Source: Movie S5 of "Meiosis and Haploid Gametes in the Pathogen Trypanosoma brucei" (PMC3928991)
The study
The authors infect tsetse flies with trypanosomes, dissect out the salivary glands, and examine the parasites that come out, asking which life-cycle forms are present, how they behave towards each other, and how much DNA their nuclei and kinetoplasts (mitochondrial DNA) contain.

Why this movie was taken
It shows the live salivary gland material used for the DNA measurements. Those measurements were made on fixed, stained cells, not in this movie. Single-panel phase-contrast sequence; no fluorescent marker is imaged, so orange or white tints are not a reporter. The dissected gland is at bottom left; the black arrow in the first frame points to it. A white arrowhead at upper right in that frame marks a free trypanosome. The measured cells were T. b. brucei 1738 GFP from flies dissected 17-20 days after infection; the strain and day for this movie are not stated. No clock or scale bar; frame interval not given.

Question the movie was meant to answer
What does the material around a dissected infected gland look like, and how do any free trypanosomes in it look and move?

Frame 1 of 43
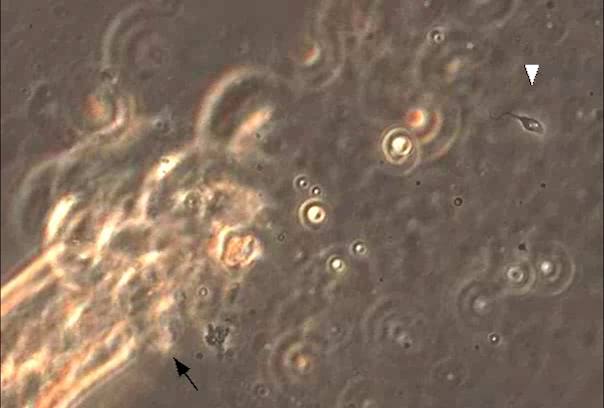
A tsetse salivary gland is a thin tube of secretory epithelium around a saliva-filled lumen. From other work, *Trypanosoma brucei* epimastigotes anchor to this epithelium by their flagella and multiply, then give rise to free metacyclics, the form injected when the fly bites. The gland is also where the parasite's sexual cycle takes place, including meiosis and the production of haploid gametes. Dissection lets cells out of this niche, so their form and swimming can be examined; DNA content has to come from the stained cells.

Here the gland appears to be open or damaged at the end marked by the black arrow: its two refractile walls lose their clean outline there, and rounded blebs and ragged tissue bulge out. The round, bright bodies nearby are probably secretion droplets or epithelial debris, though rounded cells cannot be excluded.

The trypanosome under the arrowhead is free of the epithelium. It has a short, pear-shaped body and a slender flagellum running well beyond its narrow end, unlike the elongated body, with the flagellum attached along most of it, typical of many trypanosome stages. This shape would fit a gamete, but phase contrast shows neither ploidy nor kinetoplast position clearly. The flagellum is curved, as in a beating one, but later frames must show whether it is swimming.

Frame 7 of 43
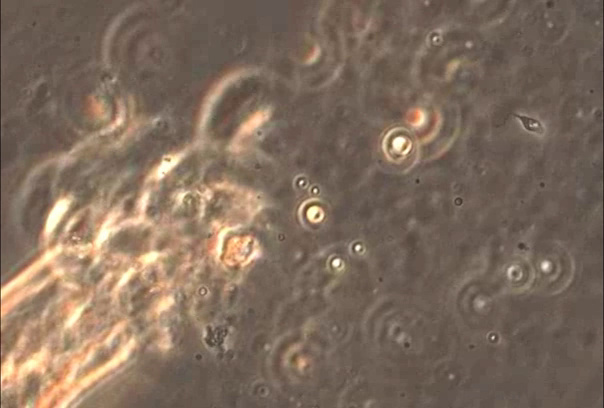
The trypanosome's flagellum is active, but the cell is not swimming anywhere. The flagellum changes its curve and visible length from frame to frame, fading and reappearing as it probably sweeps out of focus, while the pear-shaped body wobbles slightly in place with its narrow, flagellated end still facing the gland. This supports beating, so the cell is alive.

In trypanosomes generally, the axoneme's dynein motors usually drive waves from flagellar tip to base, pulling the cell flagellum first. Here that would carry it toward the gland, yet it makes no net progress. The body may be lightly stuck to the glass, or the beat may be too irregular to propel it; with an unknown frame interval, the pause could also be brief. The beat direction cannot be read at this sampling.

The gland's open end keeps its shape. Small granules at the bend of its wall shift slightly, perhaps by Brownian motion or jostled by parasites inside, though none can be resolved.

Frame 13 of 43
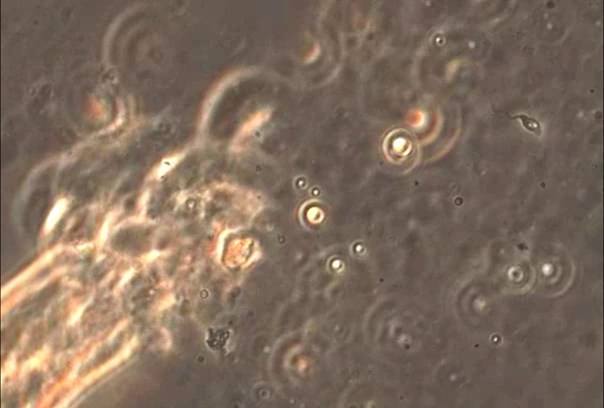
The trypanosome keeps beating without travelling. Its flagellum stands up in a sharp bend for several frames, opens into a shallow V, and ends this interval as a clear, stepped S-like curve toward the gland. The tapered front bends with it, yet the flagellated end stays nearly in place while the rounded rear swings sideways by about a seventh of the body length. That would fit a flagellum whose base runs along the narrow end, with its bending rocking the elastic body behind it; phase contrast does not resolve the attachment itself.

Continued beating with no progress over a second stretch makes a short pause less likely. Bends that reverse and cancel would explain it. So would a light hold, but the steadier narrow end argues against the rear being the stuck part.

The gland begins to move: its trunk slides toward its torn end by about a tenth of the trypanosome's body length, while the large bleb and the free trypanosome stay behind. The wall's edge at the bend becomes more continuous as the bright granules there fade, so moving tissue probably carries them through focus. No trypanosome is seen leaving.

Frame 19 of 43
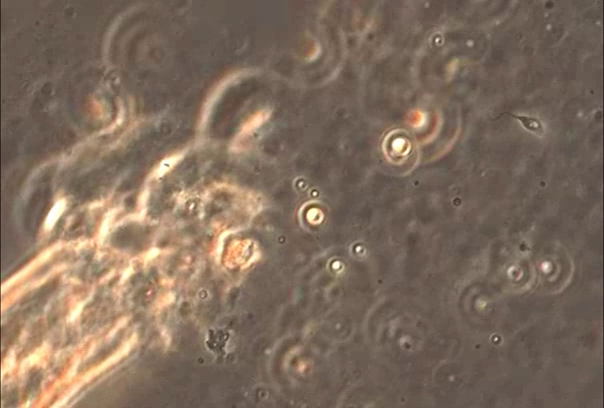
The trypanosome is still spending energy on its flagellum, and the beat now swings its body without moving it forward. The flagellum fades to a faint trace around frame 17, stands up sharply beside the tapered front in frame 18, and ends as a long, thin curve toward the gland. As it folds, the rounded rear swings sideways by about a fifth of the body length while the flagellated end barely shifts. The cell therefore pivots near its narrow end, where the flagellum pushes on it; any light hold is more likely there than at the rear.

Dynein needs a steady supply of ATP, so this cell's metabolism is still working outside the gland. In other work, procyclic insect-stage trypanosomes use proline as their main carbon source [PMC5289646].

With the flagellum in view, its free part is about as long as the body, which strengthens the gamete-like reading of its shape without proving it. No second trypanosome touches it. The gland's trunk has begun to shift sideways, toward its large blebs, with both walls moving together. Tsetse salivary glands have an innervated muscle sheath [PMC4725261], so contraction is possible, but flow or a tug on tissue outside the view would look the same.

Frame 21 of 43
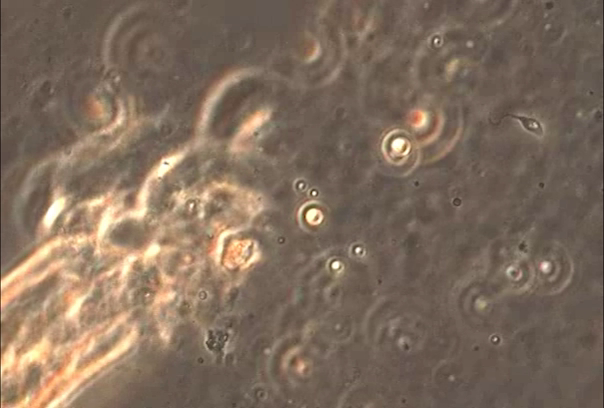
The torn gland is now moving quickly: both walls and the torn tissue jump sideways together, toward the large blebs, by about a seventh of the trypanosome's body length. The trunk blurs in the middle frame while droplets outside stay sharp and the trypanosome stays put, so the gland itself is moving, rather than the whole field drifting. The walls keep their separation, so the tube shifts or bends without constricting here. Its innervated muscle sheath could pull it from beyond the view; flow or handling could do the same, and nothing visible separates them.

The trypanosome's flagellum bends most sharply near its free end. The curved filament of the last note keeps nearly the same pose, a little fainter, for one frame, then becomes a tight hook, while the stretch leaving the body stays nearly straight. An axoneme bends where dyneins make its microtubule doublets slide unevenly, so sliding is probably concentrated near the tip at this moment. A hook would fit a wave starting at the tip, but these poses cannot give its direction. The cell again gains no ground.

Fine texture inside the tissue changes as the gland moves, so it need not mean moving parasites; no trypanosome is resolved there.

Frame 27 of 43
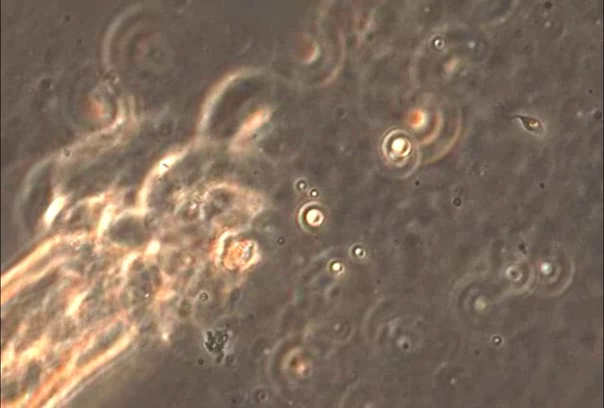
The trypanosome's flagellum bends along much of its length, and the body rocks with it. The hook seen earlier dissolves into a faint haze, a long filament returns around frame 25 in a squared-off U, and the flagellum ends turned sharply aside, its outer part standing almost at right angles to the stretch leaving the body. A filament cannot shorten and regrow this quickly, so the faint stages mean that it leaves the focal plane, moves too fast for one exposure, or both. In other work, forward-swimming *T. brucei* turn around their long axis as they beat [PMC6737910].

Here the clearest turning is in the plane of view: the rear swings one way by frame 25 and back by frame 27, while the flagellated end stays nearly fixed. The changing brightness inside the body would also suit a slight roll, though focus may contribute. It still gains no ground, so the rocking is not producing forward travel.

The gland's trunk continues sideways for a few frames and then stops, displaced by about two-fifths of the trypanosome's body length from where it began. Its walls remain parallel, and no parasite is resolved in the shifting texture inside.

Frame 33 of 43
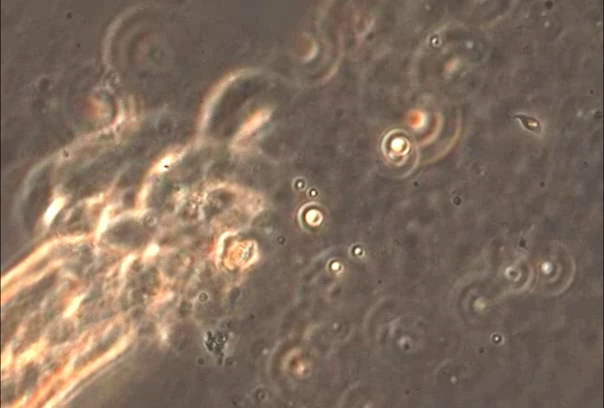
The trypanosome keeps beating in place, and its flagellum repeats poses already seen: a long stepped filament in frame 28, a loop around frames 29 and 30, a slender filament toward the gland in frame 31, then a short stretch bent sharply aside close to the body. The bend now lies near the flagellum's exit, so active bending is probably not confined to the tip, although the distal part may simply be too faint to see. The rear swings far to one side around frame 31, by about a fifth of the body length, and returns by frame 33, while the flagellated end stays nearly fixed. That reversal fits a rocking cell better than lasting shape change. The cell as a whole makes no net progress.

The gland's trunk stays displaced toward the large blebs but starts to slide back along its own axis, away from the torn end. Fine granules at the wall's bend reappear and fade again as the tissue passes, which weakens any idea that the earlier fading meant lasting loss. A small ring-like body beside a dark vesicle sharpens, probably a droplet entering focus. No trypanosome emerges.

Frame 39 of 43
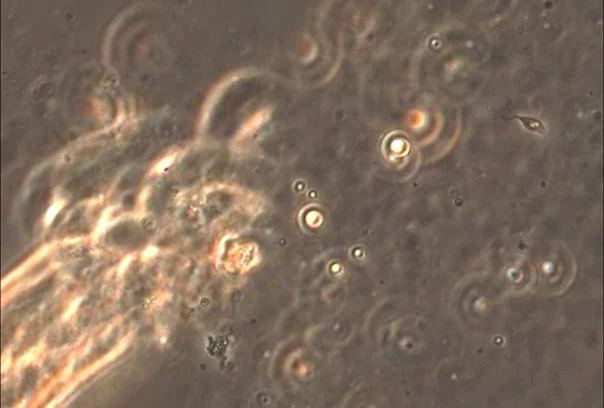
The trypanosome's free flagellum unfolds and folds again: the bent stretch gives way to a long filament with a hooked tip in frame 35, fades around frame 36, then stands sharply aside from the body through frame 39. Building new axoneme takes hours in other work, so this return supports a flagellum of constant length that bends, moves fast or leaves the focal plane. The rear swings aside again as the body becomes slimmer and tapered at both ends, which favours a rocking cell over one rounding up as it dies.

It still makes no headway. At this scale water gives no coasting, so a beat whose strokes retrace themselves yields no net travel; a light hold near the narrow end remains equally possible.

Around the gland, the loose clump and crystal-like debris shift away from the torn end between frames 33 and 36, while small particles near the trypanosome do not follow. A local flow past the opening would explain this. The trunk itself only begins to ease back toward its first position. Near the torn end, a small cluster of bright granules comes into view and stays for several frames; secretory granules or debris entering focus would explain it, and no trypanosome is resolved there or seen leaving.

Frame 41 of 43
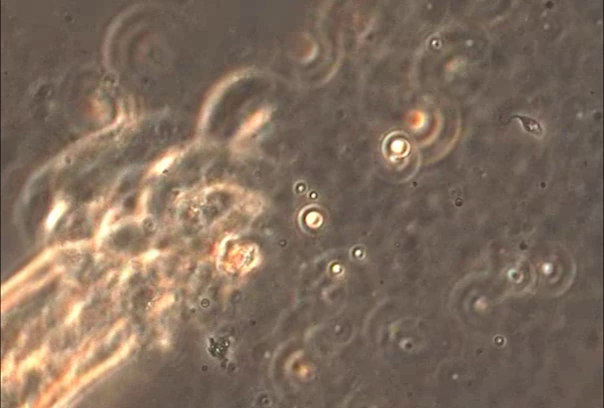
The gland now swings back: both walls and the torn tissue move together, away from the large blebs, recovering more than half of their earlier displacement. The trunk blurs in frame 40 while droplets and large blebs outside stay sharp, so the blur comes from gland motion rather than a focus change of the whole view. A return toward the starting place would fit relaxing muscle or an elastic tube released from a pull; flow remains possible. The granule cluster near the torn end dims and partly returns with this blur, so it gives no sign of secretion or of parasites escaping.

The trypanosome takes no part in that movement and keeps bending its flagellum. The filament fades for one frame, then returns with a bend where it leaves the tapered front and a reversed, hooked curve farther out. Opposite bends along one filament are what a travelling wave looks like when frozen: dyneins on different sides of the axoneme are probably active at different points along it. One pose cannot give the wave's direction, or exclude bends that grow and fade in place. The rear swings partway back, which again fits rocking, and the cell keeps its place among neighbouring particles.

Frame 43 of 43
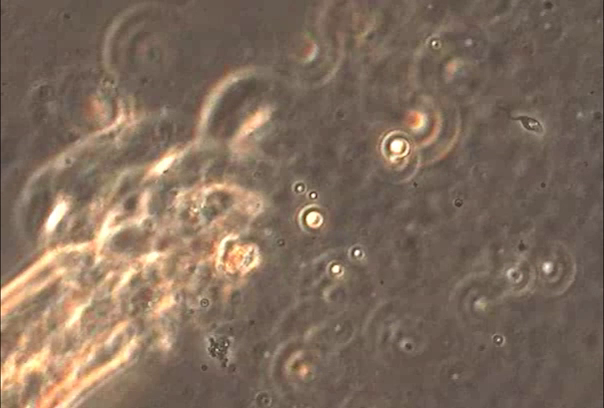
The trypanosome is still bending its flagellum as the movie ends, so its motor and energy supply have lasted throughout. The hooked filament holds much the same pose for one frame, then becomes fainter and turns the other way beyond the tapered front. The distal curve has probably unbent, swung out of focus, or both. Similar poses in successive frames could mean a brief slowing or a beat sampled at nearly the same phase, so no beat rate follows. The cell stays in place among its neighbours.

The gland completes its return: the trunk comes back almost to its starting position, so its shift was reversible. The loose debris that had moved away from the opening does not come back with it.

Over the whole sequence, the material contains one clearly resolved free trypanosome: short-bodied, with a long free flagellum, active but not travelling. Its shape fits a gamete, although a late meiotic intermediate can look much the same [PMC8113336], and haploidy rests on the fixed-cell DNA measurements. It meets no partner here, so the movie cannot show mating or fusion. The flickering granules in the torn gland still reveal no identifiable parasite.

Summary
In an infected tsetse salivary gland, trypanosomes multiply attached to the secretory epithelium and, in other work, also go through meiosis and mating there. Dissection has exposed the gland contents: the marked end looks torn, with blebs and ragged tissue. The round bodies outside are probably secretion droplets or debris. The gland does not stay still. Between about frames 13 and 23 its trunk shifts sideways as a unit, by up to two-fifths of the trypanosome's body length, remains displaced until about frame 38, and returns almost to its start by frame 42. The large blebs and the free trypanosome do not follow.

One free trypanosome is clearly resolved. It has a short, pear-shaped body and a slender flagellum extending beyond its narrow end. The flagellum is active throughout: curved in frame 1, S-like in frame 13, hooked in frame 21, turned sharply aside in frame 27, a long filament in frames 31 and 35, and fainter in frame 43. Such rapid changes fit a flagellum of constant length, driven by ATP-powered dynein, that bends, moves quickly and probably leaves the focal plane at times. The body rocks about its flagellated end but makes no net progress. The frame interval is unknown, so no beat rate follows.

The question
The movie answers this partly. The gland material is a torn tube of epithelium surrounded by blebs, droplets and granules (frames 1–43); changing texture within the moving gland reveals no identifiable parasite, and none is seen leaving. The free trypanosome is short and pear-shaped with a long free flagellum (clearest in frames 1, 13, 31 and 35), and it beats and rocks in place. That appearance is well supported for this one cell, but one cell cannot show how free trypanosomes usually swim. Its shape fits a gamete, though a late meiotic intermediate can look similar [PMC8113336]; ploidy and kinetoplast number or DNA content cannot be read here. With no partner in contact, the movie cannot test mating behaviour.

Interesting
1. The cell beats without travelling, and its rear swings by up to about a quarter of the body length while the flagellated end stays nearly fixed (frames 17–18, 25, 31). It may be lightly held near the narrow end, or its strokes may cancel. I am confident about the lack of travel and the steadier narrow end, but not the cause. High-speed imaging on non-adhesive glass, with a gentle flow to test for tethering, would separate these.

2. The gland trunk shifts sideways and returns (frames 13–23 and 38–42), blurring as it moves fastest around frames 20 and 40 while outside droplets stay sharp. Its walls keep their separation. Contraction of the innervated muscle sheath known from tsetse glands [PMC4725261] could pull it, but so could flow or a tug outside the view. Confidence is high in the movement, low in the cause. Imaging the whole gland with and without serotonin or a muscle blocker would test this.

3. Bending appears at different places: a distal hook (frame 21), a bend near the flagellum's exit (frame 33) and opposed curves (frame 41). This could be a travelling wave or a change between beat modes. Confidence is moderate that bend position varies, low for wave direction. Imaging at hundreds of frames per second, at several focal depths, would trace the waves.

